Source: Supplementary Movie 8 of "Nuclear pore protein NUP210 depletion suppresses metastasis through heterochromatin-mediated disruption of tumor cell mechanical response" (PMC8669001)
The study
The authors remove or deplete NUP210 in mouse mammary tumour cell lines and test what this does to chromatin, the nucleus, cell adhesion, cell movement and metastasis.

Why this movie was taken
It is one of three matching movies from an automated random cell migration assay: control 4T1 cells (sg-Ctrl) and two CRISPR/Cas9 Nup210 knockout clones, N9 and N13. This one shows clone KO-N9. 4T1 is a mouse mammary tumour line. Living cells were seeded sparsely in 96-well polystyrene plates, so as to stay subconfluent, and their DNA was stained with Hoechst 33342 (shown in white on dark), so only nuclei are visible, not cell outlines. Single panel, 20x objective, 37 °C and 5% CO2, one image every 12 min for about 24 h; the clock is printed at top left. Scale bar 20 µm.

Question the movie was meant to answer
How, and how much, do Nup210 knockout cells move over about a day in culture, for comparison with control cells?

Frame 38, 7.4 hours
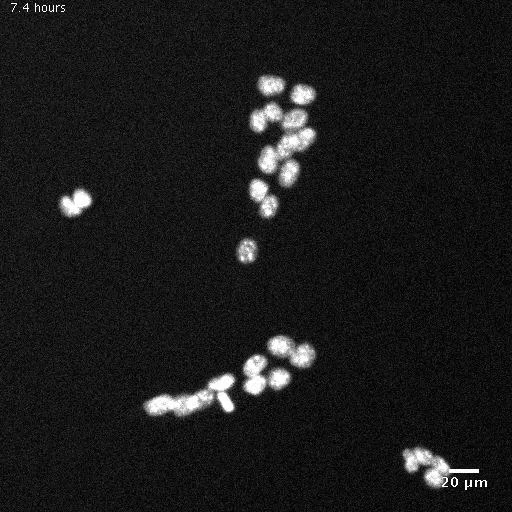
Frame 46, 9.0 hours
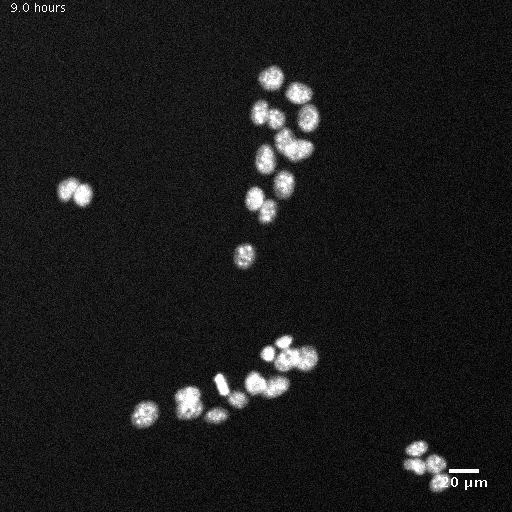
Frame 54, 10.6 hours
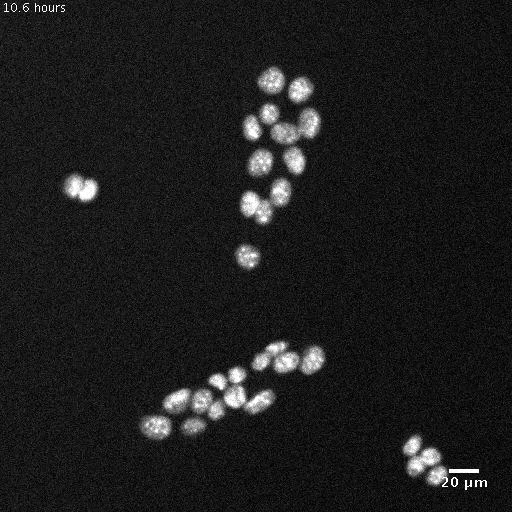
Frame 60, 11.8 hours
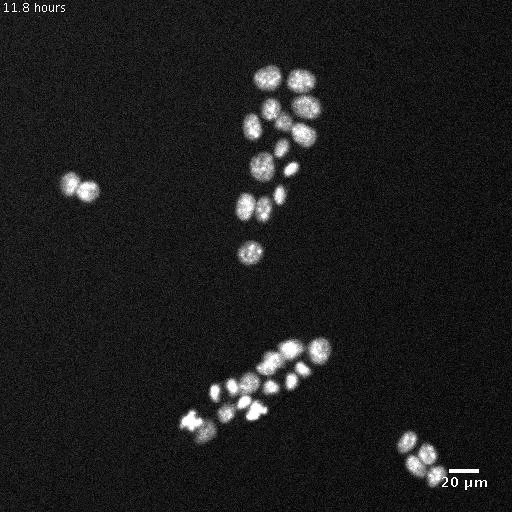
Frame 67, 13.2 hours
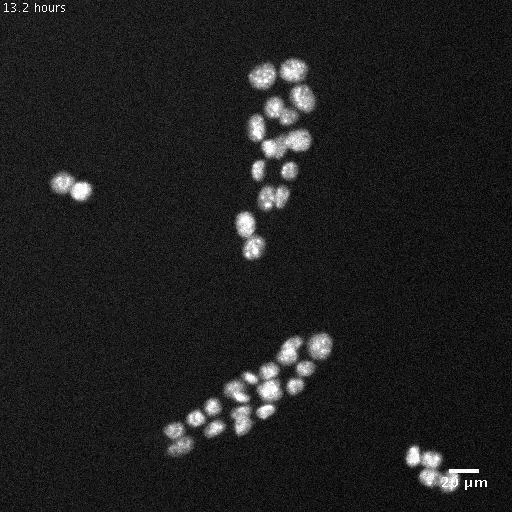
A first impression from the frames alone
Most divisions appear to be oriented along the long axis of the cell group. The notes describe each division but not its orientation. In the chain, plates often lie across the long axis and the two chromatin masses separate along it: about 11.6 h, 15.2-15.4 h, 17.2 h, the mid-chain burst at 23.0-23.4 h, and 24.2 h. In the larger group, the plates at 7.4 and 8.8 h and several anaphases at 11.6-12.4 h also separate roughly along the group's axis. Two clear exceptions fall late in the first wave, in crowded interiors: the chain cell at 12.4-13.0 h and the larger-group cell whose plate seemed to turn about 90 degrees at 12.6-13.0 h. In other epithelia, spindles align with cell elongation, tension or cadherin contacts. If that holds here, division would add length to these narrow groups and help keep them as chains, a contribution to shape that does not need crawling. A role for tension or junctions is inferred, because neither is labelled.

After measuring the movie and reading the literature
Tumour cells divide along their group's long axis
In two narrow groups of Nup210-knockout mouse mammary tumour cells in one movie, 19 of the 23 divisions found split within 30 degrees of their group's long axis and none across it, but the cause is untested and the groups still grew wider and less chain-like.

First, what cannot be shown here. Only DNA is stained, so cell outlines, junctions and tension are invisible; nothing was perturbed; and the control field has no narrow group. The cause, and any role of NUP210, are untested.

What is seen is clear. When a cell in a narrow group divides, the direction of the split decides whether the group gains length or width. I found 23 divisions in the two large groups of this knockout movie. Nineteen separate within 30 degrees of their own group's long axis and none beyond 40; random directions never matched this in 200,000 simulations. A second analysis gives 20 of 23. Each group shows it separately, as do 16 of 16 time blocks. The groups point about 50 degrees apart and divisions in one ignore the axis of the other, so a common plate or camera direction fails. One of the first reader's two exceptions is really 21 degrees off; the other is oblique at 38.

What might set the direction? An axis drawn only from neighbours predicts 16 to 19 of 23. The mother's nucleus does worse, 12 of 23. But several nuclear outlines were merged, and of six clean elongated nuclei, four predicted the division well and only one clearly did not. So contacts, tension and plain cell elongation along the group all remain possible, and I give contacts or tension no more weight than elongation.

Other movies do not settle it. Clone N13's single band has four divisions, three within 30 degrees of the band, but only one of four follows its neighbours. In the broad control colony 10 of 22 lie within 30 degrees of the colony axis, not different from chance, with a hint of alignment at seven locally elongated sites.

The proposed consequence is not supported: by 24 h both groups had doubled in width and were less elongated, though longer.

The source paper plots speed (Fig. 7f) and nuclear area around mitosis (Fig. 4n). No text, viewed figure or supplementary legend reports division direction; the peer review file was barely readable. The principle is known: contacts orient spindles through E-cadherin and LGN in MDCK cells, junction geometry does so in frog tissue, and shape or stress does so in epithelia. What is left as new is the count in free tumour-cell groups. The next test is membrane and E-cadherin labelling in both genotypes, in chains of matched shape.

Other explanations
1) Hertwig long-axis rule through whole-cell shape: about 40% as the main cause, as likely as contacts or tension. For: 4 of 6 clean elongated nuclei predict division within 17 deg; MDCK at low density follows the long axis. Against: one clear counter-example (C1, 72 deg), and the group axis beats the nuclear axis in 19/23. Nuclear shape is a poor stand-in for cell shape, so it stays open.
2) Common external direction (stage, flow, plate): below 3%; swap and permutation fail it. A separate scratch under each group is not strictly excluded.
3) Chance or selective picking: below 3%; 0/200,000 simulations, two pipelines agree, but picking was unblinded.
4) Projection of tilted spindles: below 3%; plates are edge-on and daughters are 16-32 px apart, and projection has no reason to favour each group's axis.
5) Circularity (earlier divisions shape later axes): minor; axis taken before anaphase, local axis excludes the mother.
6) NUP210 loss as cause: untested, below 10%.

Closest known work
Nearest, opened in passages: PMC5216124. In MDCK cells E-cadherin recruits LGN to contacts and orients the spindle perpendicular to the contact; an E-cadherin-coated wall suffices. Same: division toward neighbours predicts division along a chain. Differs: MDCK, labelled and causal, no free chain.
PMC6381790 (opened in passages): in stretched frog tissue division follows tricellular-junction shape and needs cadherin, even in round cells. Differs: embryonic tissue under imposed stretch.
PMC13691091 (opened in passages): division follows the long axis at low density and principal stress in dense epithelia; cites Hart et al. 2017, which I did not open. Differs: confluent, stress measured.
PMC7850623 (opened in passages): small MDCK colonies elongate mainly by cell elongation. Related to group shape; no free chain divisions.
PMC4872764 (abstract only): breast cancer cells in 3D divide along the cell's long axis. PMC11165716 (abstract only): stress overrides interphase elongation in Drosophila.
Left as new: only the count itself, 19/23, in free unpatterned 4T1 knockout groups. No report on 4T1 or Nup210 division orientation turned up in three searches.

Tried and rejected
Automatic bright-object detection of mitoses failed on saturated, overlapping nuclei. Rejected: chance, a shared stage or plate direction, the chain 'exception' at 12.4-13.0 h, and preservation of chain shape. Weakened after re-checking: the claim that the mother's nucleus does not predict division (merged outlines G9-G12) and the claim that the control shows no alignment (local subset p=0.055). Left out: the two-cell group at left (two overlapping divisions in frames 95-97), the right quartet (no division seen), the overlapping N13 pair at frames 8-11, unclear control events, and control pair K10 (merged on refinement). The seed-jitter test moved the angle by 0.0 deg, so it shows only that refinement converges, not the true angle error. Spindle rotation was not measured (12 min frames).

